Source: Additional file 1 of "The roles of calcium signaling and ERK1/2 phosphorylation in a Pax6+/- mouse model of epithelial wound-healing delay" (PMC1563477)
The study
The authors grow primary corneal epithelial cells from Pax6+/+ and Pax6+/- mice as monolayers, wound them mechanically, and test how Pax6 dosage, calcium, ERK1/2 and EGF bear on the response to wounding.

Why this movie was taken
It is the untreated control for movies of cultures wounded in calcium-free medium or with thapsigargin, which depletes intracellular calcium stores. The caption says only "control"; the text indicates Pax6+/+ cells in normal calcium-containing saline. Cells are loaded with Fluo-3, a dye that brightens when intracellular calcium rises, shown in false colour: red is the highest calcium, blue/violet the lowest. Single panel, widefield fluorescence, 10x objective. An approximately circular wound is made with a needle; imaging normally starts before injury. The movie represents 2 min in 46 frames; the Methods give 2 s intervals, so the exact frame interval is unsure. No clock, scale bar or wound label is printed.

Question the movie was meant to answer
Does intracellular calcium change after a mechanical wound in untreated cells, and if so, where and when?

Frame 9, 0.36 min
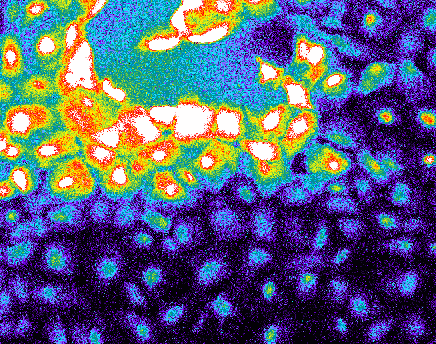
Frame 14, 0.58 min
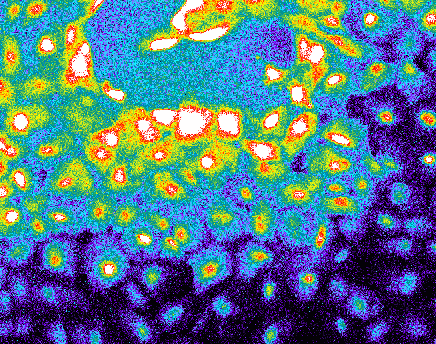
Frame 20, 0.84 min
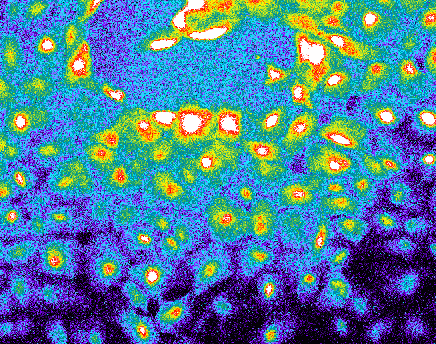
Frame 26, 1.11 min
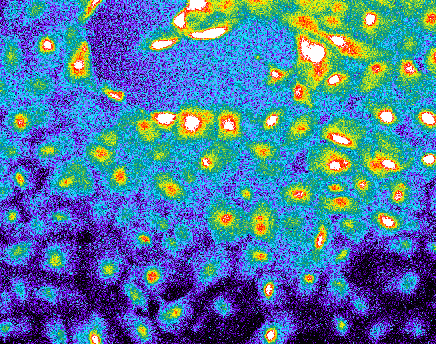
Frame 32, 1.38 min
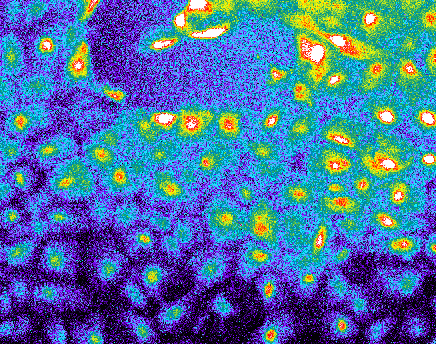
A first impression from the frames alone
Spilled dye clears from the wound as a moving left-to-right edge, and calcium stays high longest on the side that clears last. Seen: just after injury the wound fluid is brightest at its left and lower left, beside the leaking margin cell, and the early calcium wave leads on the left and below. From about 0.62 min a dark zone opens at the left wall. It widens rightward with a curved edge (clear at 0.93-1.64 min) and covers most of the wound by 2.00 min, while the right part stays brighter for longer. Cells on the right are recruited late and stay elevated. Inference: the leaked Fluo-3 may act as an accidental tracer of extracellular drift, so ATP spilled with it could be carried the same way. That would explain the left/right asymmetry without cell differences. Alternatives are pure diffusion from an off-centre source that has run dry, or dye above the right-hand cells adding false signal. The sharp late boundary between dark wound and bright right-hand cells argues that most of their signal is cellular.

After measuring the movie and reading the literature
Leaked dye and lingering calcium share one direction
In one needle wound, dye spilled from broken cells cleared from the left of the hole first and the right last, and 26 of 27 cells on the right kept raised calcium for a long time against 4 of 20 on the left, but the movie cannot show whether moving fluid is the cause.

When an epithelial sheet is wounded, broken cells spill their contents and neighbours answer with a wave of calcium. Here they also spilled Fluo-3, so the wound fluid glows. The first reader noticed that the glow clears from left to right and that calcium lingers on the side that clears last. Both are present in this one wound. The cause is untested: no replicate, flow reversal or apyrase is available, and the model I could run discriminated poorly.

In the cell-free wound the dye is first brightest at left. By frame 26 the gradient has reversed, and half-decay moves from frame 21 near the left to frame 44 near the right, about 110 pixels away. It is not glare: halos outside recruited tissue are far weaker at the same distance. The fluid also stays brighter toward the bottom.

Of 111 segmented cells 99 responded. Raised calcium lasted 20 frames or more in 26 of 27 right-hand cells and 4 of 20 left-hand ones. At matched distance all 12 right-hand cells outlasted the left median, and unsaturated cells agree. The right-hand signal is mostly cellular, since a dark hole among those cells stays dim. Near the wound all sides start at similar times, from few cells, so the difference is mainly in how long calcium stays up.

Some measurements go against a link with the fluid. Within 70 pixels of the wound the left-right trend in duration is unclear (25 cells), it weakens when the far right is excluded, and duration does not rise toward the bottom, although fluid lingers there too.

Dye starting at left cannot become brighter at right by diffusion alone. Either fluid drifted, or right-hand margin cells leaked for longer. A drift model fits slightly better, but its synthetic control was fitted as well without drift; regression gave little drift, and the late lumen is brightest beside still-bright right-hand cells. In the thapsigargin movie spilled dye also clears unequally, lingering at left. The calcium-free movie cannot test this.

The paper prints stills of this wound. Its 150 s panel shows the right side still raised, while the text reports row averages and a return to baseline. Suramin blocked propagation, so a carried agonist is plausible, not shown. The nearest idea in print is tracer-matched bulk flow of wound signals in plants; ATP crossing cell-free areas is described for astrocytes and cornea. In ten searches of open papers I found no spilled indicator used this way in epithelium. The practical lesson is modest: check bath movement before averaging calcium decay around a wound.

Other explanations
1. Leaking cells running dry in sequence, left first and right last, with no drift (about 30%). For: the lower-left patch fades early; right and lower margin cells stay saturated; lumen excess at right falls away from the wall (25.5 to 17.6 at frame 46). Against: the gap beside already-saturated right margin cells starts dim (18 at frame 6).

2. Tissue or cell differences at right (loading, thickness, damage) that slow calcium decay independently of the fluid (about 25%). For: one wound; the effect is strongest at x>300, unclear within 70 px, and does not follow the fluid vertically. Against: baseline brightness has no left-right trend and adjustment for it leaves the effect.

3. Glare or dye lying over the cells (about 5%). Against: short measured halo, dim hole among right-hand cells, recruitment edges that follow cell outlines.

4. Pure diffusion from one left source: disfavoured by the gradient reversal. With added right-hand sources it becomes rival 1.

5. Bleaching, focus or display scaling: would not order decay in space; unsaturated cells agree.

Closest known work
Nearest, PMC9586480 (opened): in wounded plants a fluorescent tracer and the calcium wave travel with similar dynamics, consistent with bulk flow of a wound chemical. Same: tracer used to ask whether flow carries a wound signal. Differs: plant vasculature, added tracer, wave front, replicated. Left as new here: spilled indicator as an unplanned tracer at one epithelial wound, and signal duration rather than arrival.

PMC5640625 (opened): ATP released near the injury passively diffuses over cell-free areas to drive distal astrocyte calcium. No drift or directional bias in the passages read.

PMC3436752 (opened): states that corneal epithelial wound waves cross acellular regions via ATP. No dye tracer or directional bias in the passages read.

PMC11023258 (opened): membrane-disruption calcium waves in corneal epithelium; nothing on flow or asymmetry found by search terms.

PMC1563477 is the source (opened). PMC2857883 and PMC6409003 were seen in search results only.

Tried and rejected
Glare as the lumen signal: rejected by the edge-spread measurement. Saturation as the cause of the duration asymmetry: rejected, unsaturated cells agree, though only 4 on the left. Local advection-diffusion regression: low explained variance and negative (unphysical) diffusion terms; not used as support. Interior transport model: weakly favours drift but failed its discrimination control. Iso-level edge tracking: too few usable frames. Distance-matched, near-wound and vertical tests of the dye/calcium link: the first supports it, the other two do not. File 2 as a no-dye control: wound not usefully in view, and EGTA would darken leaked Fluo-3 anyway.

